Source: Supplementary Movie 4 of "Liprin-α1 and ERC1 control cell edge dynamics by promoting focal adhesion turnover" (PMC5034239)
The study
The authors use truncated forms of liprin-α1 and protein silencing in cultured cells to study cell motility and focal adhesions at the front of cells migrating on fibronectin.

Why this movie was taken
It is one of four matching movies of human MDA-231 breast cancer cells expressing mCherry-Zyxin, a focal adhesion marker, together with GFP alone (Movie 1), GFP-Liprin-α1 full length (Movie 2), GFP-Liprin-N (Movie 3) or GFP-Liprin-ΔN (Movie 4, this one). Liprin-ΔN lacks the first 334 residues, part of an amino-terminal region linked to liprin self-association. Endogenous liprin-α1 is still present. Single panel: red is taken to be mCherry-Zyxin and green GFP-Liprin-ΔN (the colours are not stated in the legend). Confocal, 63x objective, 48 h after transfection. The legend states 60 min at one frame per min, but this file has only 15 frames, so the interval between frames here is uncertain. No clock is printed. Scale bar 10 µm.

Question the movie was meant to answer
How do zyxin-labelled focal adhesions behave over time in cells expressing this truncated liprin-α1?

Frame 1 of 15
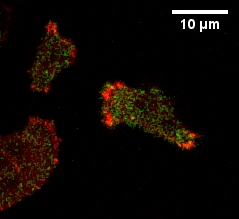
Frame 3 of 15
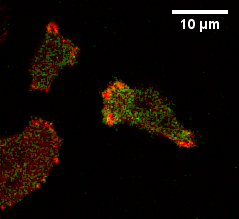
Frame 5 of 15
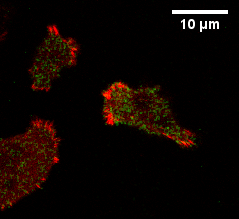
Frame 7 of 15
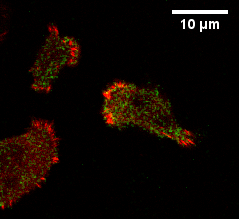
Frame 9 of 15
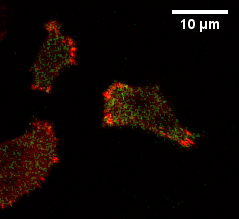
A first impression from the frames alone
Lobe edge cycles out and back to a fixed zyxin row. Frames: the edge rounds out by frames 6-7, falls back to the zyxin row at 9-11, then rounds out again at 14-15, while the row stays nearly in place. Inference: older adhesions act as a retraction stop, and new membrane gains no zyxin-bearing contact far enough ahead to ratchet the edge forward. This would separate protrusion from adhesion advance, a plausible failure if edge liprin platforms are impaired.

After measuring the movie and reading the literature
Cell edge swings while its adhesions stay put
In one lobe of one small cancer cell making a shortened liprin-α1, the edge moved out by about 0.5-1 µm, fell back once to a nearly fixed row of adhesions and started out again; edges also swing in a control cell, and such cycling beside adhesions is already known.

A lamellipodium normally moves forward by pushing out, making new contacts and holding on to them. The first reader saw a lobe in a small liprin-ΔN cell that pushes out, drops back to a standing row of zyxin adhesions and pushes out again, and read it as a failure to hold new ground. The tests that would show the row stops retraction, actin or paxillin imaging and a perturbation, cannot be run on this file, so the mechanism stays untested.

The movement is real, in one lobe of one cell with one complete return. Along the lobe axis the edge goes from 2.94 to 3.68 µm by frame 7, returns to 2.91 µm at frames 10-11, and reaches 3.46 µm at frame 15, with the same shape at three thresholds. The zyxin peak behind it stays within about 0.2 µm. Drift is about a pixel or less, and the cell's top lobe moves the other way.

The reading is only half right. Two patches of the row were built during the first protrusion: the upper rises from 47-71 to about 200 ahead of an older adhesion, the lower from 50 to 174. The edge then falls back to this partly new line. The middle gained no separate contact. Row brightness rises to 192 at frame 8 and falls to 130 by frame 12. In the top lobe of the same cell the row slides half a micron inward as the edge falls.

Edge cycling is not specific to the mutant. It appears in 5 of 7 lobes measured across three movies, including one of three GFP lobes, which goes from 5.7 to 4.3 and back to 5.6 µm, and both full-length lobes. In the GFP lobe the adhesions slide inward, but in the full-length upper-left lobe an inner band stays fixed, with zyxin ahead of it. The second ΔN cell hardly cycles. Movie 3 was too dim to judge.

The paper already reports more static, longer-lived adhesions in ΔN cells (Fig 4f-h), unchanged lamellipodial persistence (Fig 2b) and a model in which failed disassembly inhibits protrusion (Fig 8). I found no plot of edge against adhesions. Elsewhere, lamellipodia that cycle by about 1.3 µm and pause at adhesions that mature are described (PMC4167701), as is withdrawal and re-growth after a new adhesion (PMC2535565).

I conclude that this is an ordinary protrusion-retraction cycle in front of adhesions that stay put (about 80%). A liprin effect is not shown; edge-aligned kymographs across many lobes of each construct would decide it.

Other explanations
1. Failure of liprin platforms to form edge-advancing contacts, specific to liprin-ΔN (about 7%). For: no separate zyxin contact ahead of the middle of the row; two of three GFP lobes measured advance steadily with their zyxin (upper-right edge 4.04 to 5.49 µm, row 3.14 to 4.21 µm). Against: new patches do form ahead in the upper third and persist; the third GFP lobe cycles 5.7 to 4.3 to 5.6 µm, and both full-length lobes measured cycle; the second ΔN cell barely cycles; the paper finds lamellipodial persistence unchanged in ΔN.

2. Competition between lobes of one cell (about 30% as a contributor; compatible with the main explanation). For: top and side lobes move oppositely, r = -0.78. Against: circular shifts give values up to +0.66 and down to -0.69; 1 cell only.

3. Focus, brightness or threshold artefact (about 5%). Against: same shape at three thresholds, a neighbouring lobe moving the other way, and field drift of about 1 px or less. A ruffle leaving the single confocal plane cannot be fully excluded.

4. Coincidence that the one retraction ended near the row (about 15%). Not excludable with one complete return.

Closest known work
Nearest: PMC4167701 (passages opened). Fibroblasts on fibronectin; lamellipodia cycle with 1.3 µm protrusions and 1.2 µm retractions, and β3-integrin filopodial adhesions mature where the lamellipodium pauses at their distal end. Same: cycling beside adhesions, similar amplitude. Different: cell type, integrin marker, filopodial shaft adhesions, cycles of about a minute. Left as new: only that one lobe of a liprin-ΔN breast cancer cell shows it with zyxin.

PMC2535565 (passages opened): focal adhesions mark the lamellipodium/lamellum boundary; in one sequence a new adhesion is followed by withdrawal and re-growth of the lamellipodium; adhesions nearly stationary. Different: spreading fibroblasts, paxillin and actin flow, seconds per frame.

PMC2684528 (passages opened): Nudel knockdown gives protrusions that retract within minutes for want of stable attachment, with robust peripheral focal adhesions. Same: the proposed failure type. Different: another protein, tested by perturbation.

PMC5034239 (source, opened): static adhesions with ΔN; no edge cycling plotted in the parts seen.

PMC3914813 (abstract opening only): protrusions repeatedly appear and retract in all directions.

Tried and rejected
Movie 3 contour analysis failed first (wrong mask, zero edge motion) and was repeated on red plus green, but the edge is too dim to serve as a control.

Green-channel edge timing in Movie 4 was too noisy.

Whole-contour count of fixed-row cycling (edge cycle over 0.4 µm, row SD under 0.12 µm), as a fraction of adhesion positions: small ΔN cell 0.34, middle ΔN cell 0.03, GFP 0.02, full length 0.03, Movie 3 0.11. Not taken as a construct effect: the two ΔN cells differ as much as the movies do, and peak switching between adhesion bands inflates row motion in Movies 1 and 2.

Strengthening of the row through the whole cycle: dropped, because intensity falls from 192 to 130 between frames 8 and 12.

Dimming of the GFP adhesions as a contrast: dropped, because the whole cell's adhesions dim.

Anti-phase between lobes: not promoted, since shifted series correlate nearly as strongly.

Frame interval: if 15 frames span the stated 60 min, the outward phase of about 6 frames would match the paper's persistence of about 20 min; inference only, no rate claimed.

